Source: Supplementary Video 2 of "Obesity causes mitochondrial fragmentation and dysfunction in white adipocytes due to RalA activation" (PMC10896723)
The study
The authors delete the Rala gene in mouse fat cells, in animals and in culture, and test what this does to metabolism and to mitochondrial shape and function.

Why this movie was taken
It is one of a pair comparing knockout cells (Video 1) with knockout cells given back wild-type RalA (this one). The cells are immortalized mouse preadipocytes from inguinal white fat, with Rala removed by Cre, Flag-tagged wild-type RalA added by lentivirus, then differentiated into adipocytes. Live imaging was by lattice light-sheet microscope. Red is MitoTracker Red (mitochondria); green is BODIPY (lipid droplets). Single panel; whether it shows a projection or a 3D rendering is not stated. Scale bar 3 µm. The printed clock runs from 0:00 to 7:51, apparently min:s; the methods mention 60 time points, so about 8 s apart if all are shown.

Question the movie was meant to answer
How do mitochondria move and change shape over time in cells with RalA restored, and how often do they divide or join, compared with knockout cells?

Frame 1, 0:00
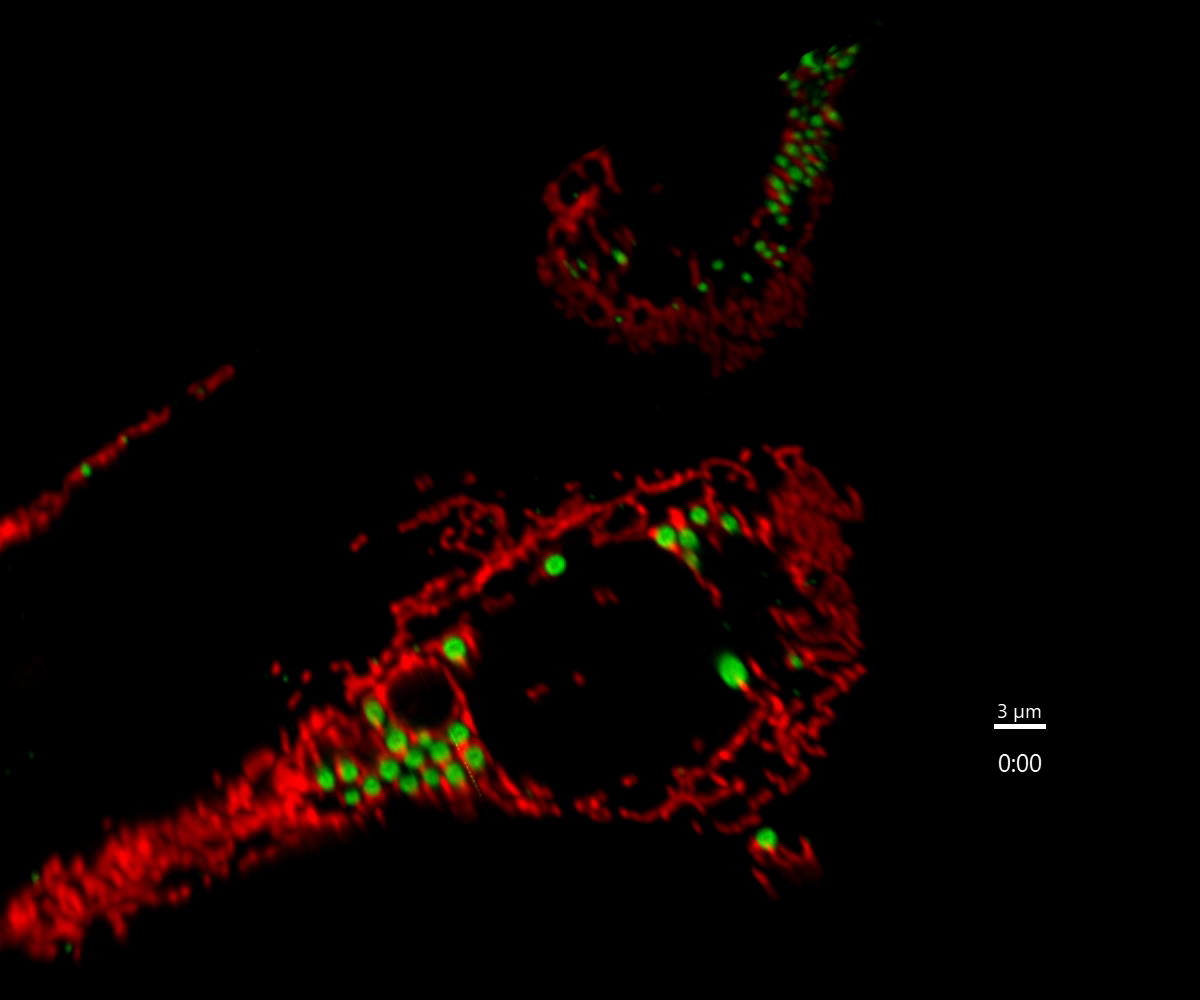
These are cultured white adipocytes lacking their own RalA and given back Flag-tagged wild-type RalA. Their mitochondria normally keep a balance between Drp1-driven division and fusion by mitofusins and OPA1, while motors carry them along the cytoskeleton. In dividing cells of other types, RalA and its effector RalBP1 help bring Drp1 to mitochondria. The movie asks how often mitochondria divide, join and move once RalA is back; only comparison with the knockout can show what RalA contributes.

The main cell is still multilocular, storing its triglyceride in many BODIPY-positive droplets about 1 µm wide, most packed beside the nucleus, rather than in one large droplet. Its mitochondria retain MitoTracker, suggesting they are polarized, and their forms are mixed: tubules and loops line the large unlabelled region that is probably the nucleus, short separate pieces lie at the periphery and within the nuclear outline, and a dense mass fills the long process. Mitochondria also surround a smaller round compartment without BODIPY, perhaps a vacuole, and several touch droplets, where fatty acids could be exchanged. Parts of neighbouring cells show similar organelles.

This mixture fits active division and fusion, but one time point cannot give rates, and some pieces may join outside the imaged depth.

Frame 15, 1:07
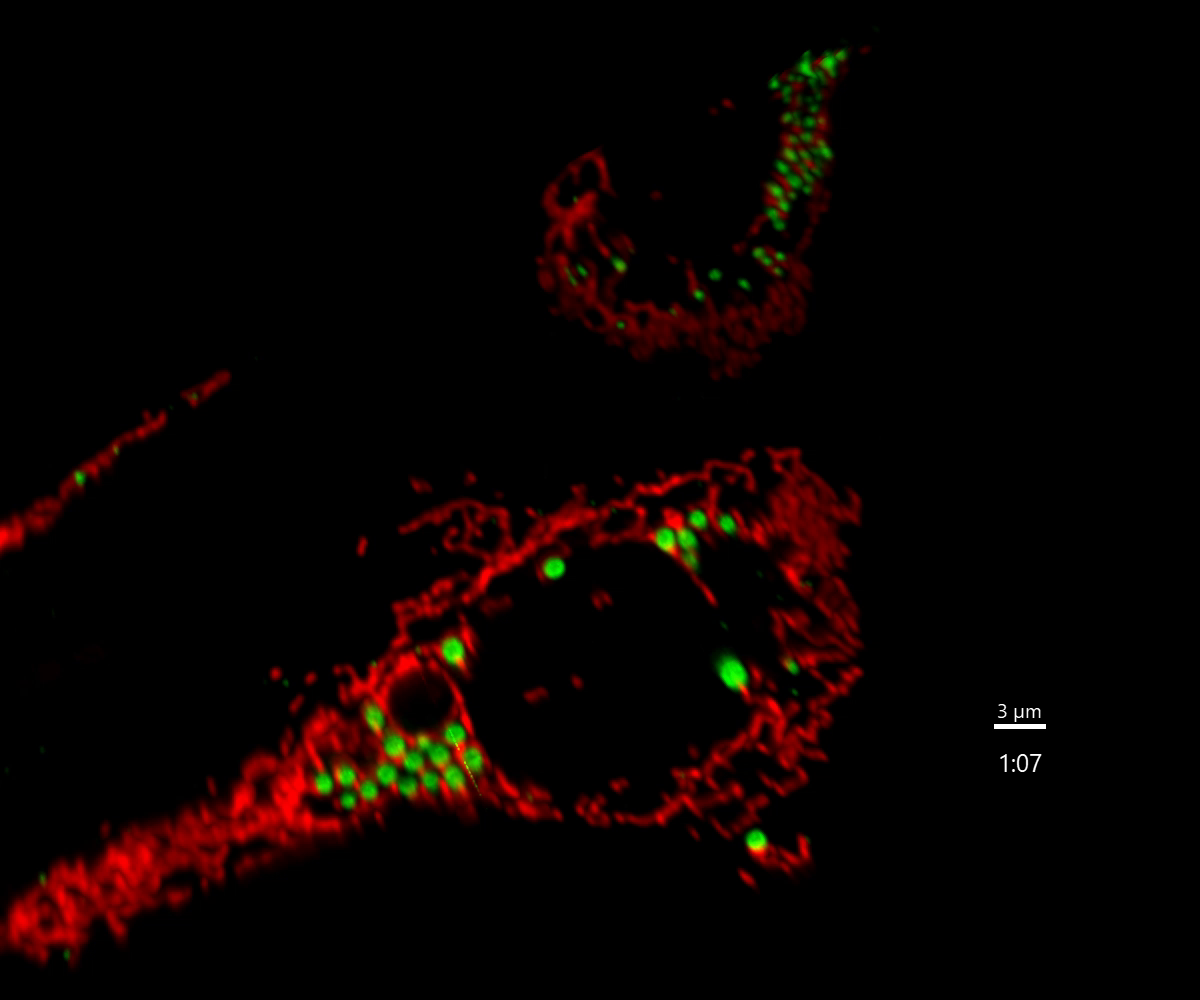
Over this first minute, the main adipocyte mostly holds its mitochondrial architecture and moves individual organelles only slightly. The tubules and loops beside the nucleus keep their layout, as do the mitochondria around the round compartment, which suggests they are tethered or hemmed in by cytoskeleton, ER and droplets. At the thin periphery, mitochondria bend and shift more, and a detached piece at the edge changes its orientation. Near the upper margin, the branch joining the marginal tubule to a mitochondrion beside the droplets has only a thin neck by the end, a possible weak point but not yet a clear break.

The clearest movement is at the lower margin. A lipid droplet moves about 0.6 µm, mostly after 0:33, and the short mitochondrion below it moves about 0.9 µm the same way, while the hooked mitochondrion on the droplet's outer side barely shifts. A whole strip of cytoplasm flowing is therefore unlikely; motors acting on single organelles, or a very local pull, fit better.

The neighbour's thin process shifts about 0.6 µm with its droplet. Droplets in the upper neighbour also shift about 0.5 µm toward the main cell, so slight retraction and displacement of whole cells are both possible.

The packed droplets neither merge nor visibly shrink, so lipid storage looks steady on this timescale.

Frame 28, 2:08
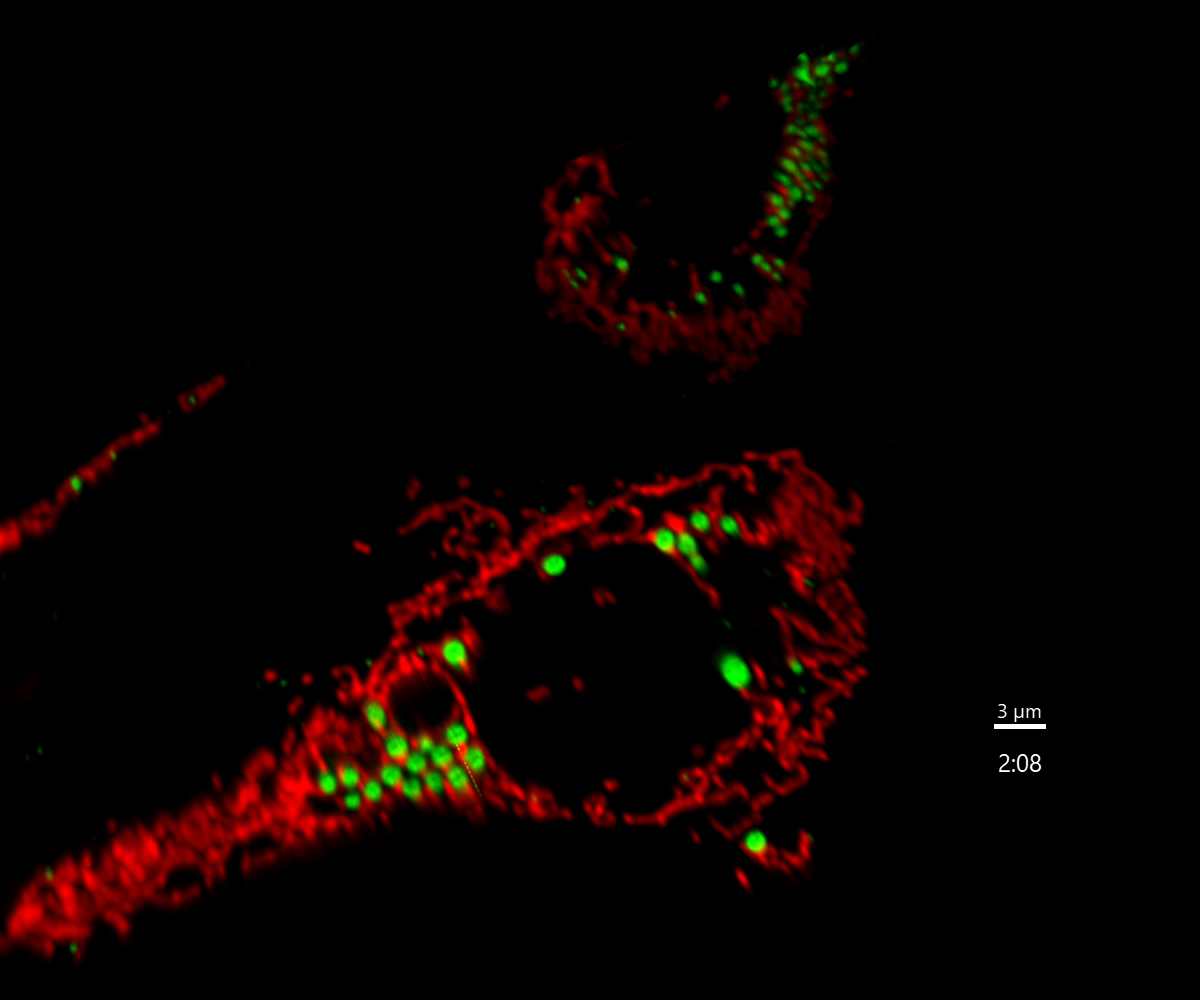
The main adipocyte keeps its overall organelle layout for a second minute, while its mitochondria continue to be remodelled locally at the thin periphery. Near the upper margin, the branch below the marginal tubule loses its link to that tubule by about 1:25 and stays apart, leaving two clear ends. This is a candidate division at a three-way junction, though one arm leaving the imaged depth would look similar.

A short detached mitochondrion beyond the nucleus turns from roughly upright to nearly flat, so it seems free to pivot, perhaps on a single cytoskeletal contact. At the opposite end of the upper margin, another short rod turns to lie along the edge, and a faint bridge to its neighbour appears at 2:08. This could be contact or an early fusion, but shared contents cannot be seen.

At the lower margin, the droplet almost stops. The short mitochondrion below it goes on for another 0.6 µm until about 1:39 and then reverses by about 0.4 µm. Such bidirectional movement fits opposing motors better than steady flow. The neighbour's thin process draws back about another 0.4 µm with its droplet, supporting slow retraction. Packed droplets remain separate, with no clear size change.

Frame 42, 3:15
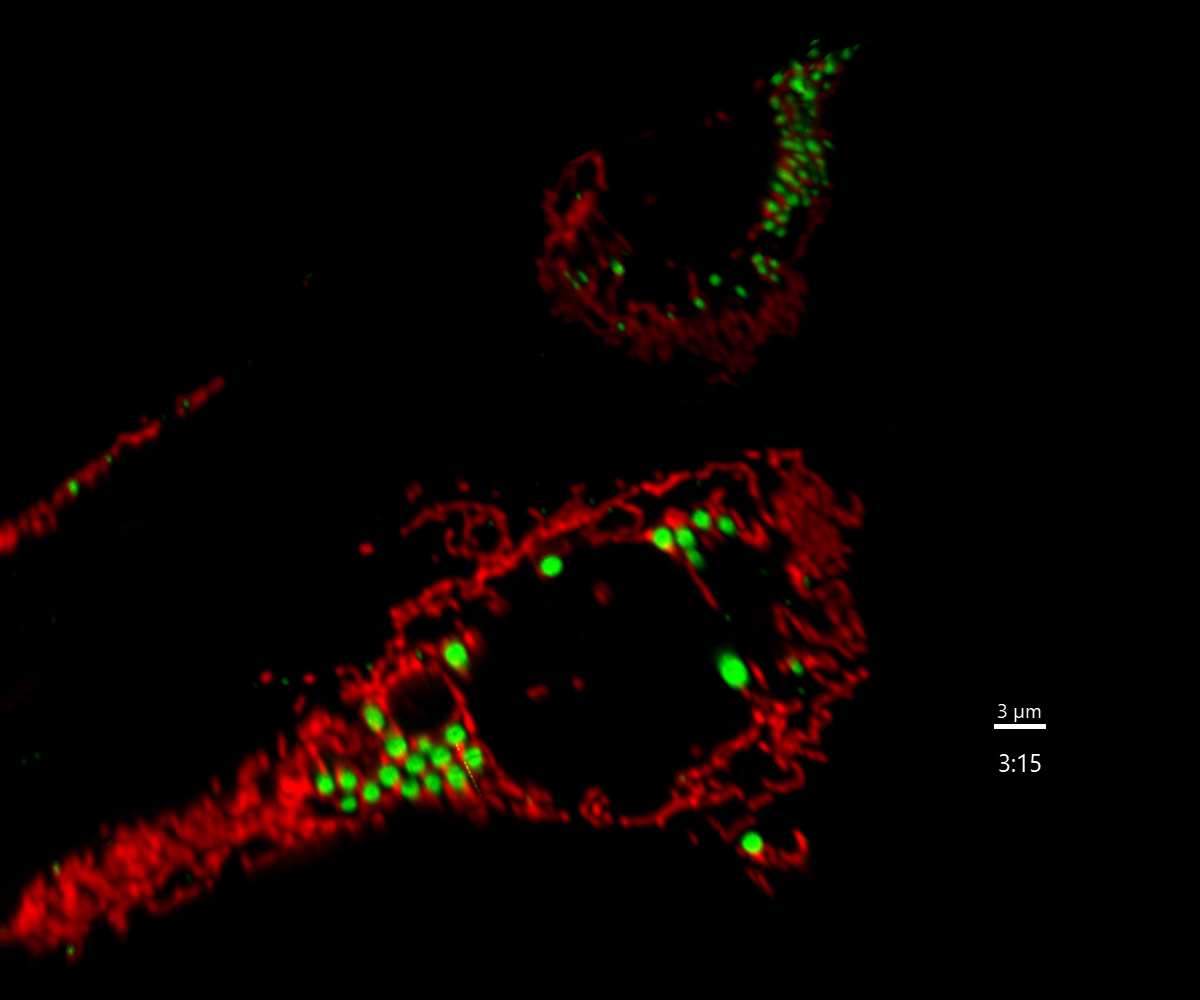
The adipocyte's mitochondria keep reshaping one by one within a stable overall network. The detached mitochondrion beyond the nucleus stays rod-like for most of this minute, then becomes a compact dot near the end. It may have turned end-on or rounded up; because no second fragment appears beside it, division is unlikely. A small mitochondrion over the nucleus also changes from elongated to rounder.

A short piece beside the lower nuclear border moves to the adjoining mitochondrial cluster by about 2:50 and becomes part of a ring-like group. At the upper margin, the marginal tubule's free end comes into line with a rod beside the dense peripheral mass, and by 3:15 the two look continuous. Both are candidate fusions, but docking, overlap or movement in depth would look the same without evidence of shared contents. The same tubule thins near its other end from about 3:05. At the lower margin, the short mitochondrion moves outward by about 1 µm beside its nearly stationary droplet, so the two are not rigidly coupled.

The neighbour's process tip nearly holds its position, so its retraction has slowed. The packed droplets stay separate, with no clear growth or shrinkage.

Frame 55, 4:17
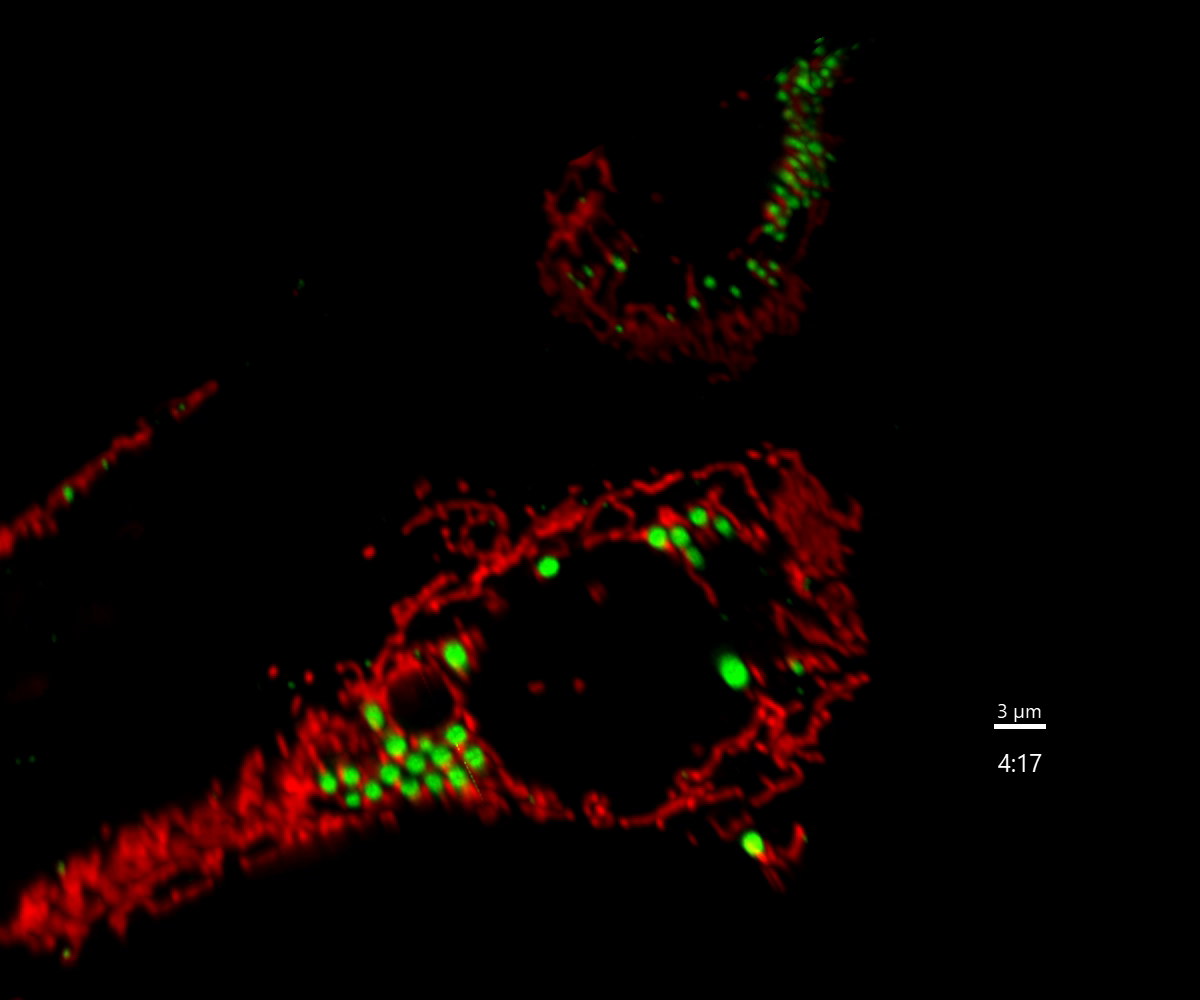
The adipocyte's clearest change is at the upper margin, where the marginal tubule comes apart at the thinned stretch. The remaining signal fades between 3:24 and 3:57 and a gap is open by 4:17, while the tubule's other end stays extended toward the dense peripheral mass. This is a good candidate division, because both ends stay bright and nearly in place; a constriction too thin to detect, or a dip out of the imaged depth, remains possible.

Toward the periphery beside the nucleus, a short mitochondrion joins end to end with the tubule reaching the cell edge, continuous by about 4:07, while its link to a mitochondrion nearer the isolated droplet weakens. It may be exchanging partners by fusion and division, though alignment would look similar.

The isolated droplet already touched MitoTracker signal at its lower rim. From 4:07 the overlap covers about twice as much of it, coming from the adjoining bundle rather than the separate short mitochondrion below. In white fat, mitochondria do attach to droplets (PMC10700548), but the droplet also looks elongated, so overlap in depth could explain this.

The detached mitochondrion stays a compact dot. The neighbour's thin process draws back about 0.5 µm with its droplet, and the packed droplets remain separate.

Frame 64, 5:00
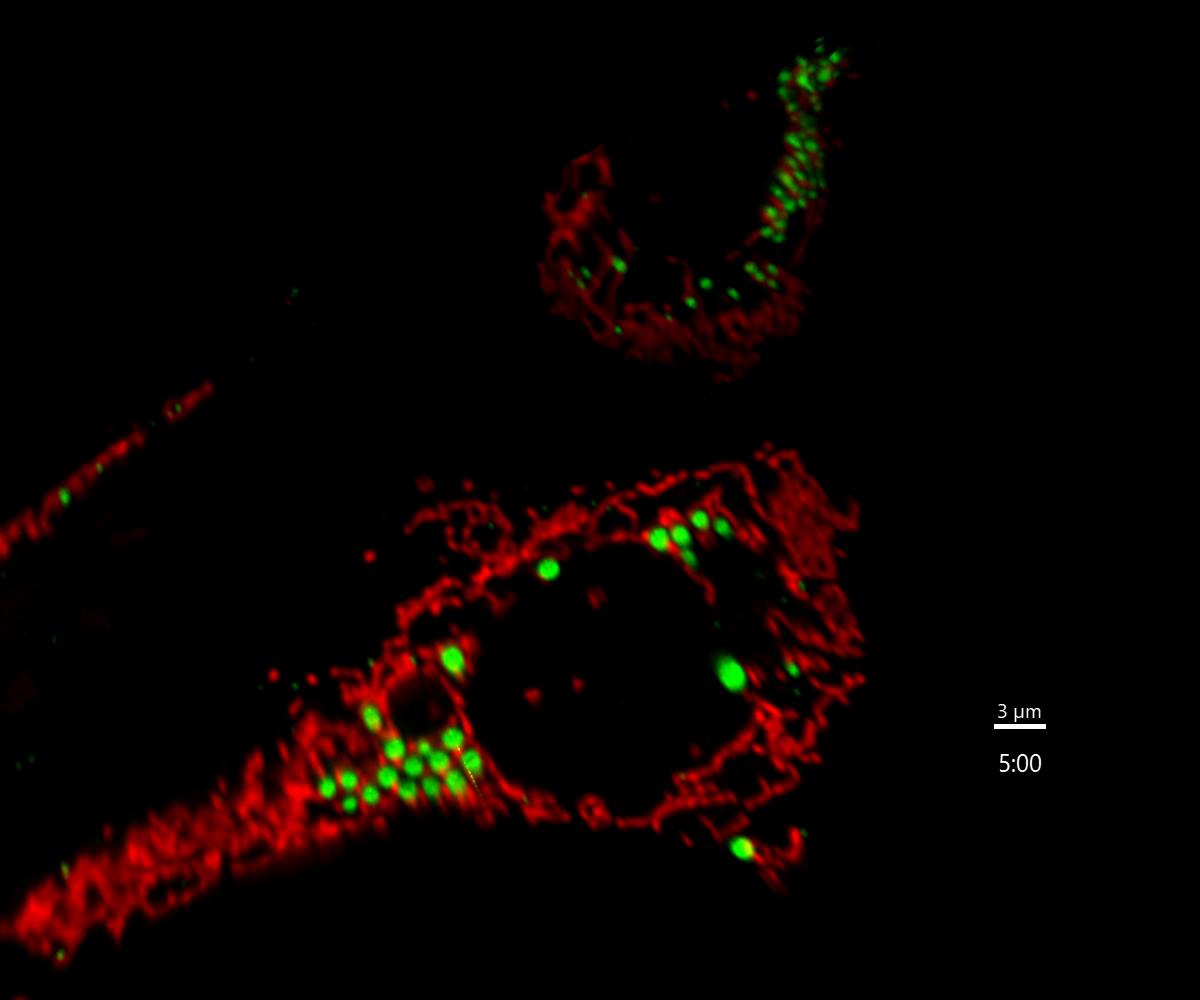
The isolated droplet at the adipocyte's lower margin is moving again, travelling about half a micrometre along the margin toward the side of the cell with the packed droplets. Most of this comes after 4:36, whereas the hooked mitochondrion on its outer side barely moves and is left further behind. This strengthens the case for independent transport over a whole strip of cytoplasm flowing. MitoTracker overlap persists but ends on the droplet's trailing side, so the contact may be sliding or stretching rather than fixed; overlap in depth remains possible.

Elsewhere the mitochondrial network largely keeps its layout. One of the two small mitochondria over the nucleus shifts a fraction of a micrometre while its partner stays, again showing individual mobility. The detached mitochondrion remains a single dot, and the peripheral tubule still reaches the cell edge, which is compatible with fusion but does not prove it. I see no clear division.

The neighbour's thin process draws back only about 0.2–0.3 µm with its droplet. The packed droplets stay separate.

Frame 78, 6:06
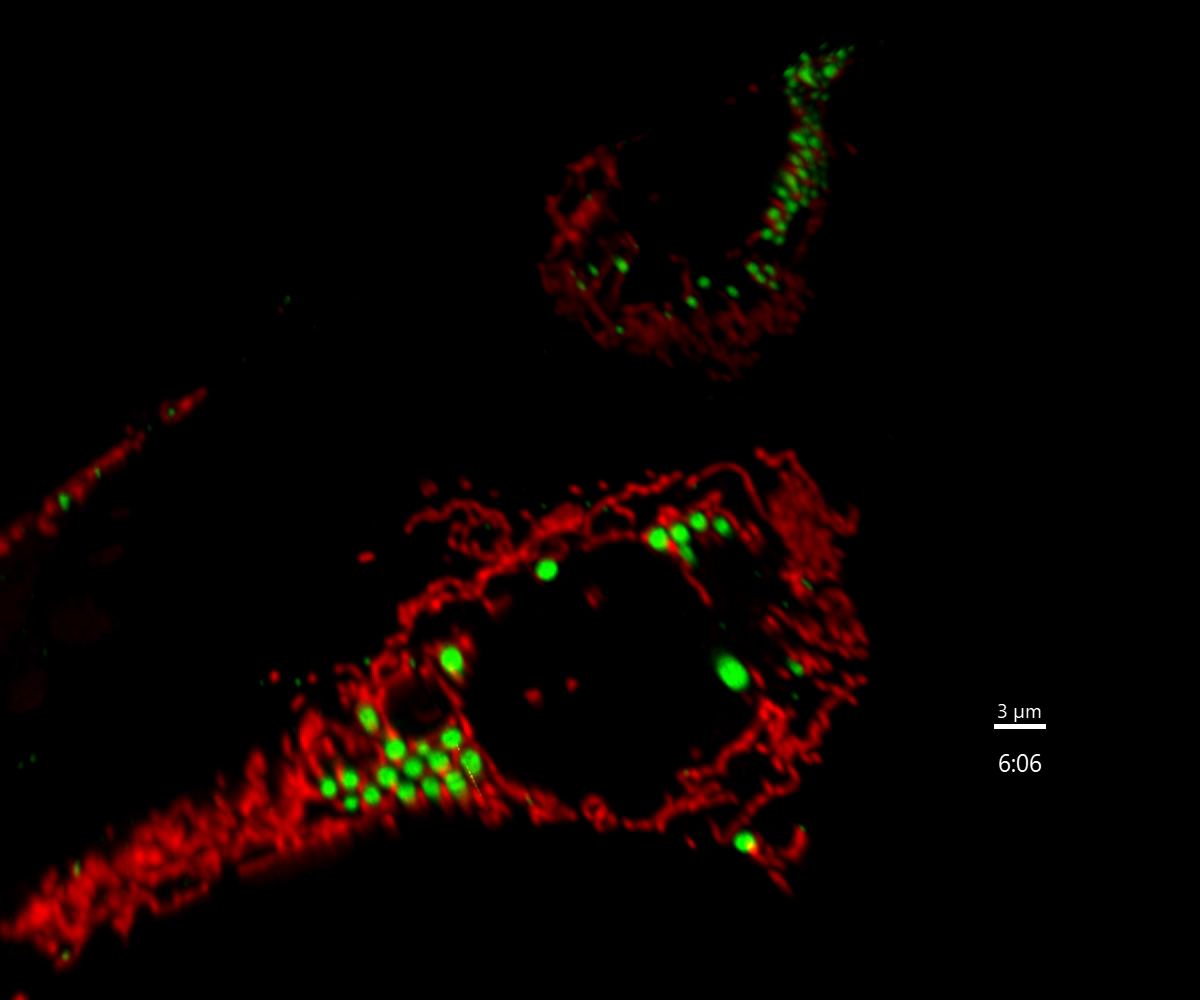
The adipocyte's detached mitochondrion beyond the nucleus returns from a compact dot to a short rod. It starts to lengthen by about 5:23 and lies nearly flat by 6:06, with no partner beside it. Such quick reversal suggests that it had tilted end-on and swung back, although brief rounding and recovery remains possible, and it further weakens the case for division.

The isolated droplet at the lower margin moves about 0.5 µm toward the cell body by 5:33, then swings about 0.4 µm back outward by 6:06, so it is being pulled in changing directions. MitoTracker overlap on its outer edge is much smaller than at 4:17, with no droplet shrinkage. Nearby, the short mitochondrion joined to the edge tubule regains signal linking it to the mitochondrion beside the droplet. It could be joining again; in HeLa cells fusion and division often follow each other closely (PMC3359327). A thin neck changing depth would also fit.

Faint, changing MitoTracker signal shows within the outline of the round compartment from about 5:33, probably a mitochondrion above or below it. One mitochondrion over the nucleus shifts slightly toward its partner. The neighbour's process tip draws back about 0.5 µm, its droplet only about 0.2 µm, and the packed droplets stay separate.

